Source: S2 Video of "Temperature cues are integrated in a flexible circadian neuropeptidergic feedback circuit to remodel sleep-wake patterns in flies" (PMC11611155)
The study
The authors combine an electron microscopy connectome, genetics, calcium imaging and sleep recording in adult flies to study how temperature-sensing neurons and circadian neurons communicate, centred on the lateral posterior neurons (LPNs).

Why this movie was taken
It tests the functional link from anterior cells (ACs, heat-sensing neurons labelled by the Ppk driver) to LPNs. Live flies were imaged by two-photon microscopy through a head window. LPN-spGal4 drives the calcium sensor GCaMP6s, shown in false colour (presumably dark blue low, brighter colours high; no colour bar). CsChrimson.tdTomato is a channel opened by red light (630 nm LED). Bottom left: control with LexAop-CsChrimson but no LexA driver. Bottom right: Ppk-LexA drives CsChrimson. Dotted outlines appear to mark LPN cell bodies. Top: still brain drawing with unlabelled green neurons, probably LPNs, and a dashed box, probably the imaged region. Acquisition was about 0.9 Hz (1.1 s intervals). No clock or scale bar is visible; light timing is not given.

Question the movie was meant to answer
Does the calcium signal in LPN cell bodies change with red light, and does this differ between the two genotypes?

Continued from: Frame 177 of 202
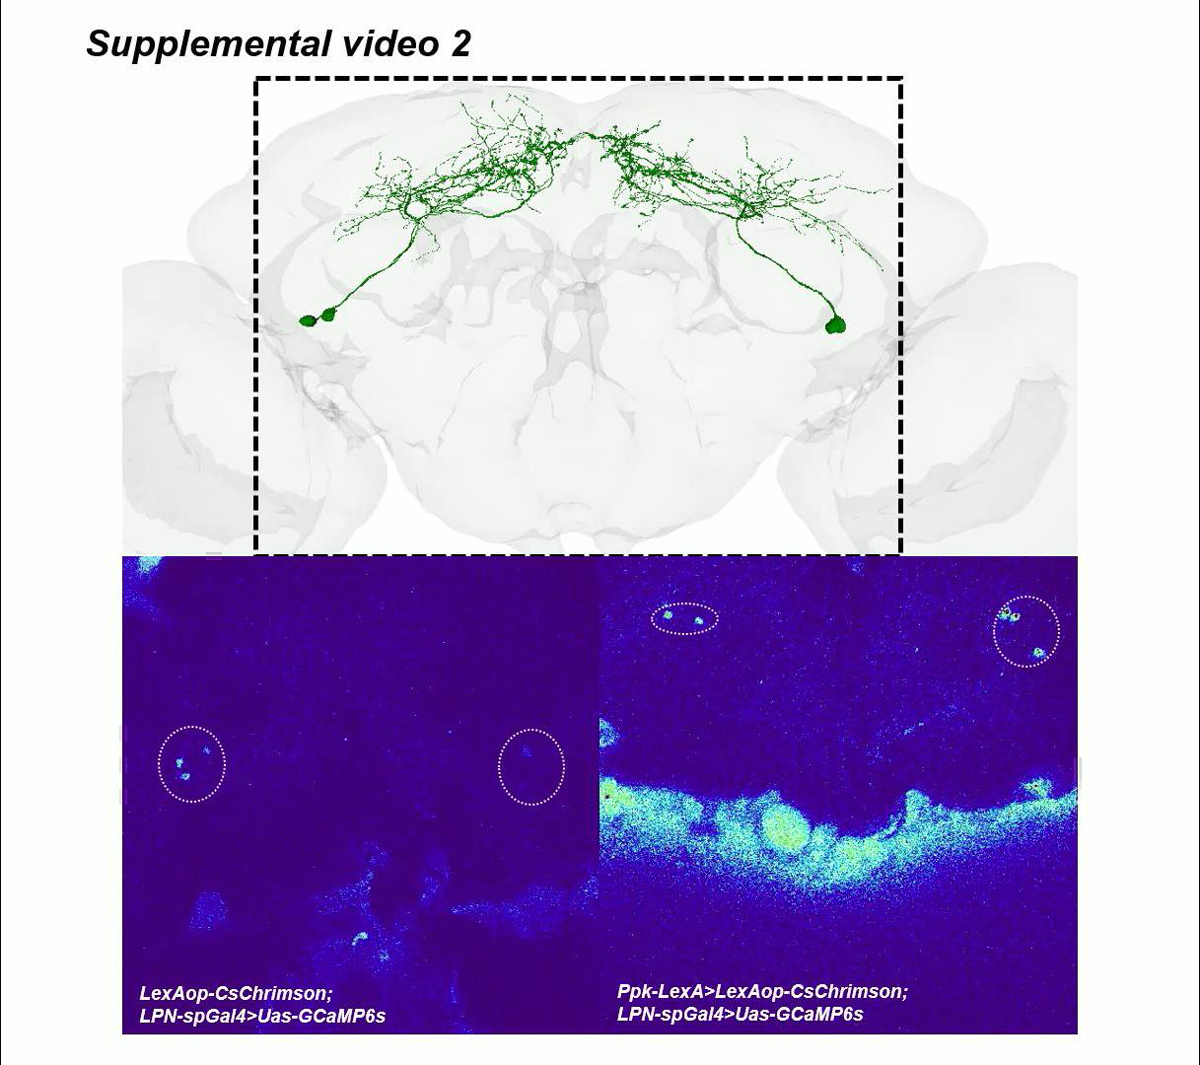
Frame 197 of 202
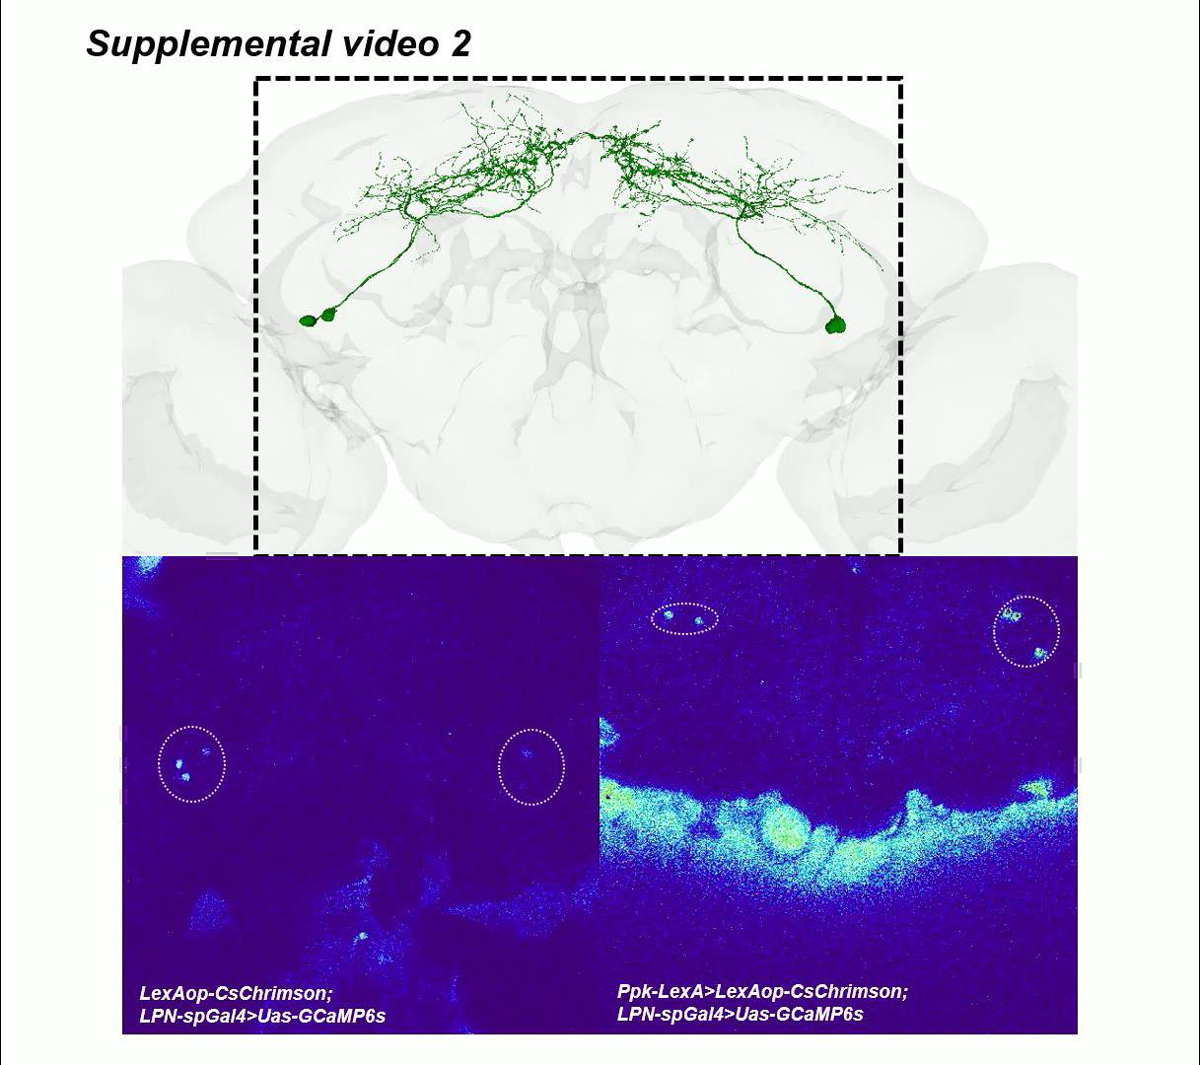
The LPNs of both flies are shown at their original resting state again, because the movie has looped back to its first acquisition. The speckle matches the opening image and no other. The apparent gain in the control's pair and lone soma is therefore the pre-light level restored by the loop, not a late rise in calcium. Just before this, in the last true acquisition, the control group had dimmed to well below its starting level while the Ppk-LexA somata held theirs. The ACs were not driven a second time.

The recording thus holds one light period, with about 11 s of observation after it. Under light, two of five Ppk-LexA LPNs showed top-of-scale cores, somewhat larger than before or after. The control also changed: its group of three rose transiently, and its lone soma was brighter throughout. AC excitation of some LPNs is possible, but this pair of flies does not isolate it from a response to light itself. Fluorescence measured in each soma against its own baseline, across several flies, would be needed to decide.

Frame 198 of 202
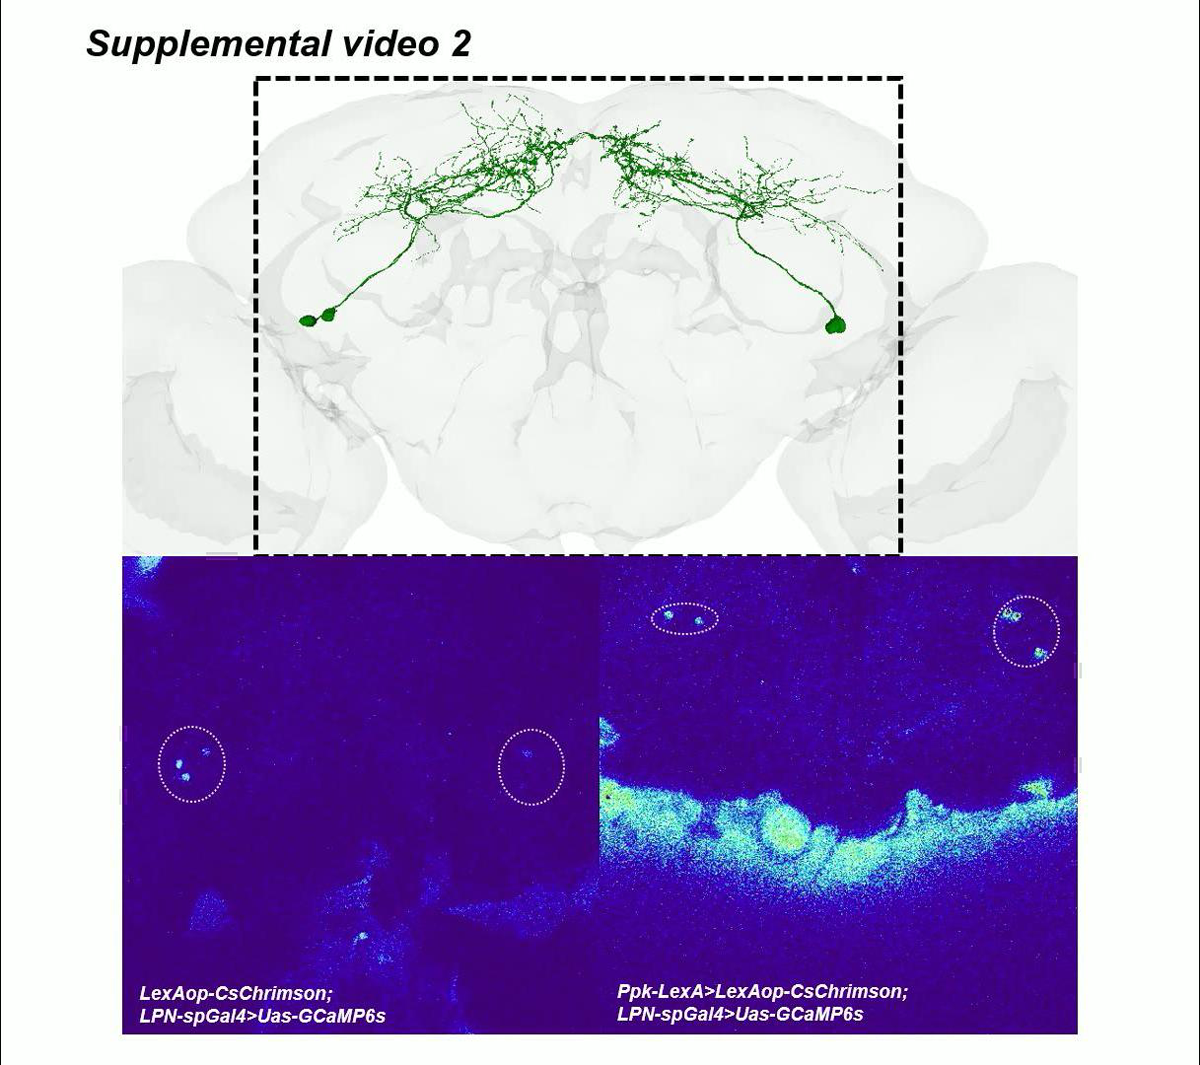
The LPNs of both flies are again shown as they were at the start, since this frame repeats the previous one and both repeat the first acquisition. All five Ppk-LexA somata and the four control somata keep the opening GCaMP6s levels, which adds no measurement of calcium after the light.

The balance of evidence stays where it was: one light period in which two Ppk-LexA LPNs showed somewhat larger top-of-scale cores, while control LPNs also brightened, one of them throughout the light. AC excitation of some LPNs is plausible but not shown by this movie alone.

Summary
ACs are heat-sensing neurons that synapse on LPNs in a published connectome (PMC11621569). If they excite LPNs, AC firing should depolarise these clock neurons, admit calcium and brighten GCaMP6s in their cell bodies. Here CsChrimson lets red light replace heat. Each acquisition is held for nine or ten movie frames, so the movie contains 20 acquisitions, about 22 s: five before light, five under light and ten after.

Through frame 48, LPNs in both flies stayed near resting level, with one brief spontaneous gain in the control pair. Lamp bands show that the light came on at frame 49 and was off by frame 99. During it, two neighbouring Ppk-LexA LPNs showed cores at the top of the display scale, while their companion and the opposite pair changed little. Control LPNs changed too: the group of three rose for two to three acquisitions from frame 59, and the lone faint soma stayed brighter throughout.

At light-off, the top-of-scale cores and the lone control cell's gain both disappeared. No second light period followed. From frame 197 the video repeats its first acquisition, so those frames show the baseline again rather than recovery.

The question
Partly. Somatic signal changed with red light in both flies, so a clean difference between genotypes is not shown. In two of five Ppk-LexA LPNs the saturated-looking core was modestly larger during light than before or after, which is compatible with excitation by Ppk-labelled cells. But these cells began near the top of the scale, where compression makes high signal look dark, and the palette is distorted in every soma under the lamp, which exaggerates the jump.

In the control, the lone soma averaged nearly three times its baseline brightness on the display through all five lit acquisitions, then fell below baseline. The background did not rise in either fly, which argues against uniform stray light, although a display floor could hide a little. One fly per genotype and one light period leave size and generality unknown, and the movie cannot show whether the connection is direct.

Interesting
First, LPNs may differ in their AC input: two adjacent cells seemed to respond while three others barely did. Different wiring, excitability or sensor level could explain this, and the two cells were near saturation. Confidence is low. Imaging each LPN repeatedly below saturation with a reference fluorophore, then comparing AC synapse counts per cell in the connectome, would test it.

Second, the control's lone soma brightened with the light and its neighbours across the brain rose transiently. This could reflect visual input to LPNs, leaky channel expression or an effect of the lamp on the recording. In another control from this paper, for LNd activation, bright LPN somata show no obvious change under the lamp, so the effect may not be general. Confidence is moderate that the display change is real, low for its cause. Blind flies, flies lacking the LexAop transgene and flies without retinal would separate these.

Third, the lamp-linked changes came and went within about one acquisition, without a rebound above baseline. Fast transmission would fit better than slow peptide signalling, but the same timing suits a lamp effect and appears in the control, so confidence is low. Faster imaging of somata and neurites, with AC transmitter release or LPN receptors knocked down, would test it.

